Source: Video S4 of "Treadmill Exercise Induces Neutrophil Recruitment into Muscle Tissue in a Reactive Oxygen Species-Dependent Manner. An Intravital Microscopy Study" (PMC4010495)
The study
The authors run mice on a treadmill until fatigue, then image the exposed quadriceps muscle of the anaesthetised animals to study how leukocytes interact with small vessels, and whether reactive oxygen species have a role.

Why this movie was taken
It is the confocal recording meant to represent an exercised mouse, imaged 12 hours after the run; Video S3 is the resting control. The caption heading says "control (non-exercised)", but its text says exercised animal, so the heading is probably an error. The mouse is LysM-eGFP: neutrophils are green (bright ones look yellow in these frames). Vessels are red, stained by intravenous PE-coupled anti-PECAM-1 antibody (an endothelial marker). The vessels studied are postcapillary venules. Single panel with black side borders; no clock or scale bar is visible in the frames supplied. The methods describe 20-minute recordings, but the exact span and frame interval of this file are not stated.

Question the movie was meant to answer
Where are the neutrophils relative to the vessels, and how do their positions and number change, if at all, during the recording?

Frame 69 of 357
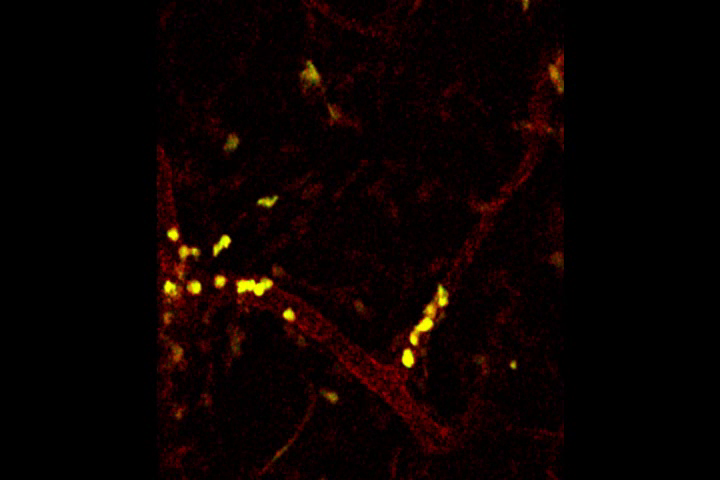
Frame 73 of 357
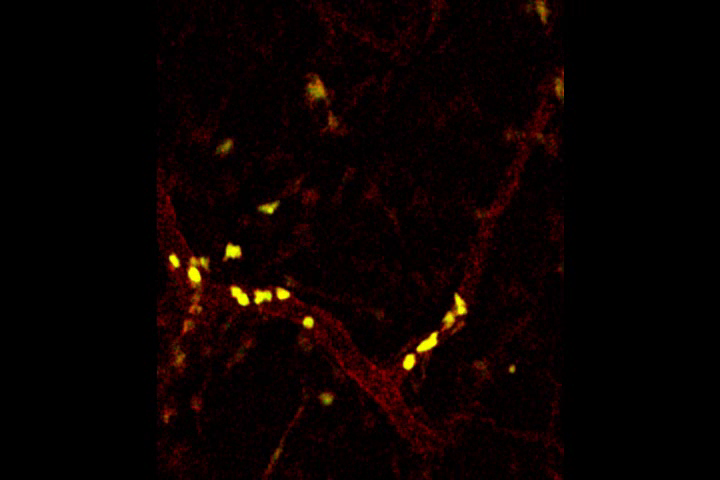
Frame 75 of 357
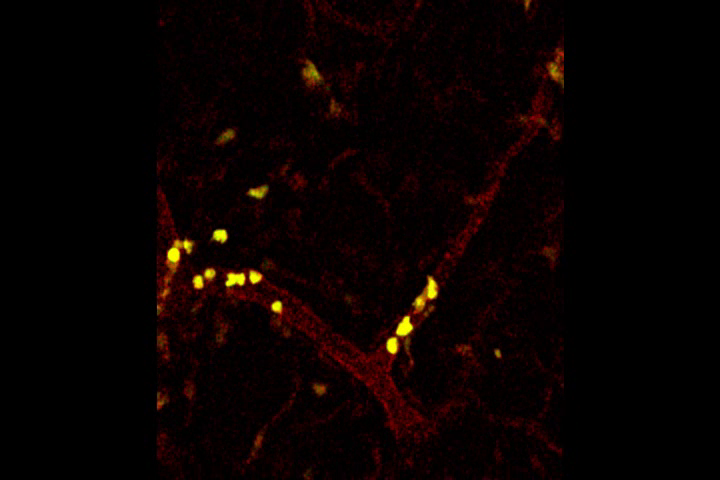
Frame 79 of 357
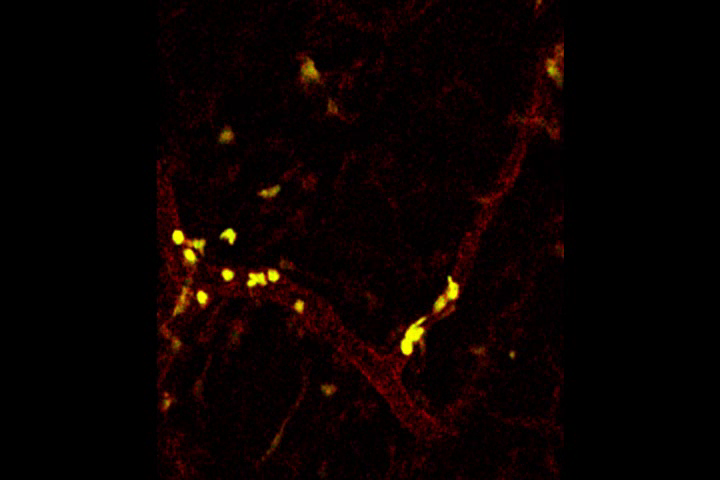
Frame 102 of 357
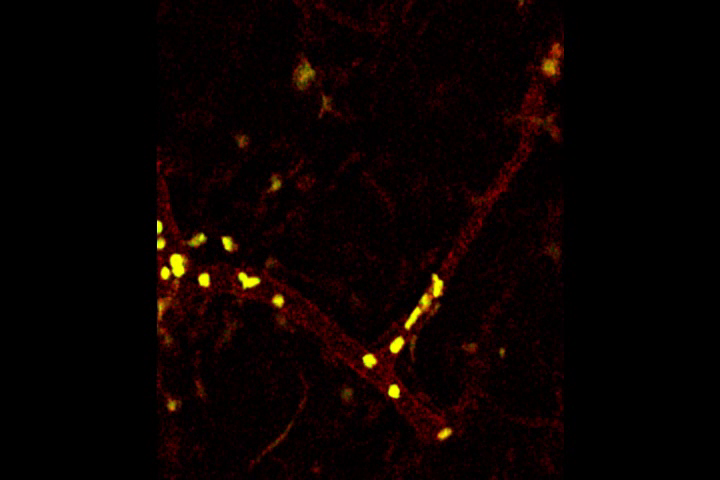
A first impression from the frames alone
Two successive emigrants from one corner meet, travel as a pair, split, and are followed the same way by the double cell. Seen: the neutrophil that draws off the corner at frames 31-51 waits a few cell widths away. The second, leaving at about frames 79-104, comes to lie beside it (130-163). The two converge around frames 173-183, and the Y-shaped body of frames 234-314 occupies the continuation of their path, separating again by frames 325-335. The double cell, which exits nearby at frames 183-203, then moves off in the same general direction (305-356). An earlier extravascular neutrophil lies ahead and seems to be contacted around frames 314-356. Inference: the Y is probably these two emigrants, which the notes did not state explicitly. Shared route and contact could reflect a common gradient, a permissive matrix track, or neutrophil-to-neutrophil relay such as LTB4, known from swarming in other tissues. They also end up nearer the resident-looking dim cell farther from the venule, a possible cue source.

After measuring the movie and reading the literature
Neutrophils leave muscle venule, pair up, then part
In one exercised-mouse movie, two neutrophils starting side by side on a small vein's outer edge move into the muscle, look merged for much of the second half and then part, while a third leaves nearby and moves in a similar direction on a separate, roughly parallel line.

Twelve hours after exhausting exercise, neutrophils leave this quadriceps venule and crawl into the muscle. What limits the claim comes first: there is one pair in one field, one optical plane, no image of any cue or fibre, and no second exercised confocal movie. Cause and true contact are therefore untested.

The sequence itself is mostly real. The file has 181 distinct images among 357 frames. Cell A draws off the wall at frames 31-61 and B at about 75-104. They touch at 172-187, are resolved one behind the other at 189-221, form one Y-shaped body from about 223 to 316, and are two cells again by 322. The Y's area (303-390 px) is close to the pair's (285-350 px), with exceptions at frame 168 and after 316. So the Y is very probably those two cells; which product is which is unresolved.

Several parts change. A and B were neighbours 31 px apart from frame 25, so they did not find each other from afar. Only one of the three departing cells, D, is seen squeezing through the wall; A and B are already at its outer edge in frame 1. The three starts cover about 67 px of wall, and D runs about 23 px beside the pair's path. A focus jump at 172-174 falls just as contact begins, so part of it may be overlap in depth.

I corrected the directions with cell-masked tissue patches. The residual drift is leftward, against the cells. All five tracked small neutrophils above the venule go up and right, 16-62 degrees; L, below it, goes right and down at -14; the dim cell M goes the other way at -128. P and Q share the direction without touching the pair, which makes relay between cells unnecessary, and L does not fit M as the source. Seven hand-chosen cells cannot separate a gradient from tissue geometry. One of the two products joins P at 350-356.

In the resting movie, 17 of 22 tracked spots stay within 17 px; four of the other five lie on or in vessels and one faint spot is ambiguous. The same tracker follows four of four moving cells in the main movie.

The paper counts transmigrated neutrophils (Figs 3C, 5D, 6C), and Fig. 4D is an uncommented still of this pair. Fig. S1 holds no confocal data. Serial exit through preferred sites is established in cremaster muscle. What remains new is the exercised setting and one suggestive pairing.

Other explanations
1. Neutrophil-to-neutrophil relay such as LTB4, about 10%. For: 1 long apposition, approach to P. Against: A and B were neighbours from frame 25, no growing cluster, the pair parts, P and Q share the direction without touching the pair. Needs receptor blockade; cannot be run.
2. Dim cell M as the source, about 5%. For: distance A to M fell from 210 to 124 px. Against: V goes rightward and ends 105 px away (U 70 px), L goes away below, and M itself moves 29 px. M's identity is unknown.
3. Matrix or fibre-gap track as sole cause, about 15%. For: roughly parallel paths and a shared rightward component in 6 of 6 small cells including L. Against: D is offset by about 23 px, directions spread. Needs second harmonic imaging; cannot be run.
4. Drift making the common direction, under 5%: drift is leftward, opposite.
The remainder is unassigned. Separately, depth overlap rather than contact for at least part of the merged period: about 35%. For: single plane, focus jump at 172-174, unequal brightness at 176-201. Against: one body for about 45 distinct images with joint shape changes, then parting as two.

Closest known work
Nearest: PMC6456621 (opened, passages): two-photon imaging of cremaster; three neutrophils left by the same 'hotspot II' in under 5 min. Same: successive exit from one venule region. Differs: stimulated cremaster, a single point rather than a roughly 67 px stretch; no later pairing in the passages read.
PMC9672103 (opened, passages): TNF-stimulated cremaster; hotspots with commonly more than 3 consecutive neutrophils, about 70% near mast cells. Same: serial exit. Differs: labelled mast cells and pericytes, focus within the wall.
PMC9038224 (opened, passages; review): attractant-led movement, paths of least resistance, LTB4 relay to followers. Supplies the candidate mechanisms; swarms grow, this pair parts.
Not opened (abstract openings only): PMC8298094 and PMC7372224 (swarming), PMC4859536 (platelets guide exit).
Left as new: only the setting, exercised quadriceps, and 1 pairing episode after exit.

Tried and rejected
Vessel registration alone left about 30 px of drift. An unmasked upper-left patch gave a false 38 px upward drift by locking onto moving cells; masking removed it. The first direction test (p about 0.001) is withdrawn as evidence: cells hand-chosen, not independent, L and M left out. Track angles are now taken from the final masked correction. Tracks were hand-seeded and checked by overlay. Which product, U or V, is A was not resolved. D's area fall from about 365 to 200 px was not used: a neighbour stays behind in the vessel. L was tracked only for frames 25-130. Random-contact null not run: one pair gives no power.

